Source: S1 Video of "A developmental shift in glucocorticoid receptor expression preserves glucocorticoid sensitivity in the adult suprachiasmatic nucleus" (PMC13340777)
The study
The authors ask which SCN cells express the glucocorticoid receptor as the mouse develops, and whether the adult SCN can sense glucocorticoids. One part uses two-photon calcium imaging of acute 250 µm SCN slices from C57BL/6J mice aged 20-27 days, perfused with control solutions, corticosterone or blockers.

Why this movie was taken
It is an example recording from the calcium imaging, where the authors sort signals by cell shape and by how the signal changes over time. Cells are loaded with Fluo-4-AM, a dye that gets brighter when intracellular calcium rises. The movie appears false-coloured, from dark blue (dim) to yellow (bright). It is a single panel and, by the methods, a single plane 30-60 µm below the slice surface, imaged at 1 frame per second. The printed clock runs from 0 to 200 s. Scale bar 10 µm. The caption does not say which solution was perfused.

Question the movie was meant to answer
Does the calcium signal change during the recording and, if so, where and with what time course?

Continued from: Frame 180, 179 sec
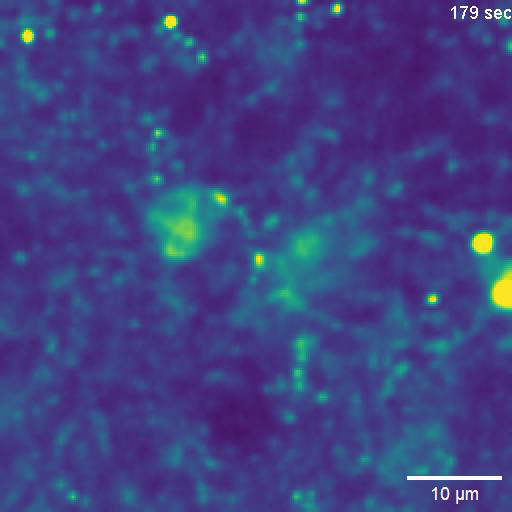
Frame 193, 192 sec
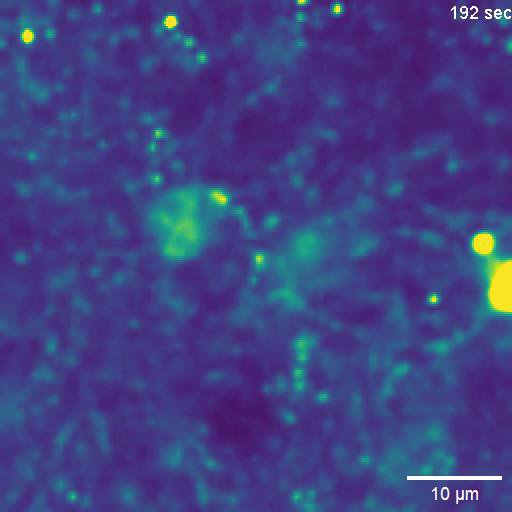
The saturated body at the edge of the field raises its calcium strongly again, while the two active cells settle above their starting levels. It brightened more weakly at 41 seconds. Now its Fluo-4 signal is nearly steady to about 188 seconds, grows by 190 and is much stronger by 192, filling the side facing the smaller saturated body and the bridge between them. Nearby beads stay in place and sharp, so this is probably calcium entering or being released in a cell cut by the field edge. Swelling or leakage from a damaged cell remains possible, but a repeat at the same site makes calcium the better explanation.

The larger soma dims until about 184 seconds and then stops falling, roughly half as bright again as before its rise, with its branched pattern persisting. Continued entry or release must be balancing the pumps there. The neighbour fades early and likewise levels off, at about half its peak excess, with only a slight bump near 185. The isolated spot returns partway to rest. The corner spot brightens a little further and the thin branch beside it stays raised, so this process is holding or gaining calcium while the soma does not.

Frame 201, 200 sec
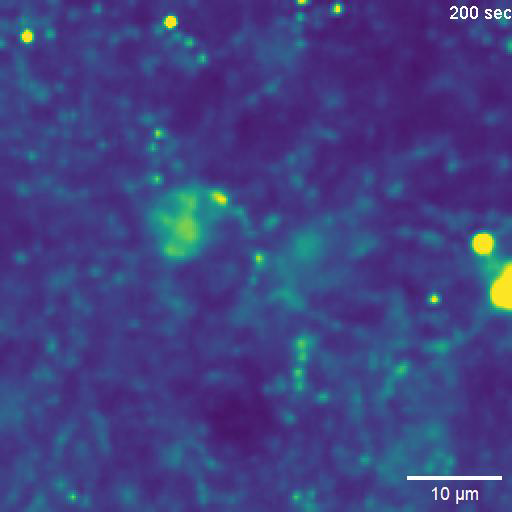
A short process segment fires briefly as the edge cell recovers. In this segment, below the edge bodies, Fluo-4 signal rises by 195 seconds, peaks at 197 and is falling fast by 200. A thin beaded strand links it with the larger edge body. The end of the strand near the body brightens with the body, peaking near 193-194, and beads farther out rise by up to a third and peak at 197-198. Calcium activity may therefore have passed from the edge cell along this process. The order is not strict, because the segment peaks just before the beads nearer the body, so separate release along one process driven by the same cell is as likely as a travelling wave.

The edge body's saturated area retreats and its bridge dims by 200, making a reversible calcium transient likelier than swelling or leakage.

The larger soma stops holding steady: its centre and lower lobe brighten modestly by 199-200 while nearby beads stay steady, perhaps renewed release. The neighbour keeps fading slightly.

Overall, calcium changes are local and staggered, lasting seconds to tens of seconds. Astrocytes probably contribute, but without the perfusion schedule or a control, corticosterone cannot be assigned as the trigger.

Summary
SCN neurons and astrocytes share a dense network and both signal with calcium. Neurons mainly admit it through membrane channels, and astrocytes largely release it from internal stores, while pumps restore rest. For about 130 seconds no cell body clearly responded, but fine processes flickered at scattered sites. One segment peaked at 23 seconds and fired again, more weakly, at 41, 63 and 117. Processes beside the field-edge bodies flared at 40 and 51, and a beaded stretch at 92 and 100.

A diffuse patch at the field edge then rose from 134 and peaked at 139. A probable process base on the larger cell brightened from 135, and that cell's soma jumped at 140-142, reaching the display ceiling. A neighbour about 13 µm away, whose mesh of fine processes suggests an astrocyte, started at 140-141, peaked at 144-146 and had largely recovered by 152. It rose again, gradually, from about 155 to 174, then fell to about half its peak excess. The larger soma cleared slowly, left the ceiling by 174-175, stopped falling near 184 and was still above its starting level at 200. The edge body, which had brightened at 41, rose strongly at 189-193, and a strand and short process segment leading from it peaked by 197-198.

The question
Yes, calcium changes, and the movie answers where and when clearly, within this plane. Isolated process sites show transients from about a second or two to roughly fifteen seconds throughout the recording. Larger events involve a soma (140-200), a neighbour and its arbor (140-152 and 155-182 and beyond), and an edge cell (188-200). Cell-wide rises take about two to nearly twenty seconds. The larger soma's true peak is hidden by saturation. Most tissue stays near baseline.

The movie only partly identifies the cells: the neighbour is probably an astrocyte, the larger cell uncertain. Slow timing does not settle it, because Fluo-4-loaded SCN neurons also show spikes of 5-60 seconds (PMC2835761), perhaps promoted by the dye itself. The trigger is unknown, because the perfused solution and its timing are not given. In the study's companion recording, corticosterone is accompanied by widespread astrocyte rises at about 150-160 seconds and again after 180, and these are nearly absent with the connexin blocker GAP26. That shows what a coordinated response can look like, but it has no corticosterone-free control and cannot be read back onto this movie.

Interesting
1. The larger cell and its neighbour start within about a second of each other, one to two seconds before or after a distant patch peaks, then recover separately, and the neighbour rises again alone. This could mean brief coupling or shared input. The timing is clear, the link uncertain. Faster imaging with gap-junction or purinergic blockers, over repeated events, could test it.

2. One process segment fires alone at 23, 41, 63 and 117 seconds, then joins both of the neighbour's cell-wide events, though a different, angular process is the brightest part of those. It may be a sensitive microdomain whose release usually stays local. I am fairly confident of the pattern, less of its ownership. Astrocyte-targeted GCaMP with IP3R2 loss or block of mitochondrial and TRP-channel sources could test the mechanism.

3. The larger cell's corner spot leads its soma (135-138 seconds), dips, then climbs from about 158 while the soma falls, and is still more than twice its early level at 200. A thin branch curving from it toward the neighbour stays raised too. It may be a process with its own release, or a neurite of another cell crossing there. I am moderately sure; focus or dye could contribute. Volumetric ratiometric imaging and local IP3 uncaging could test this.

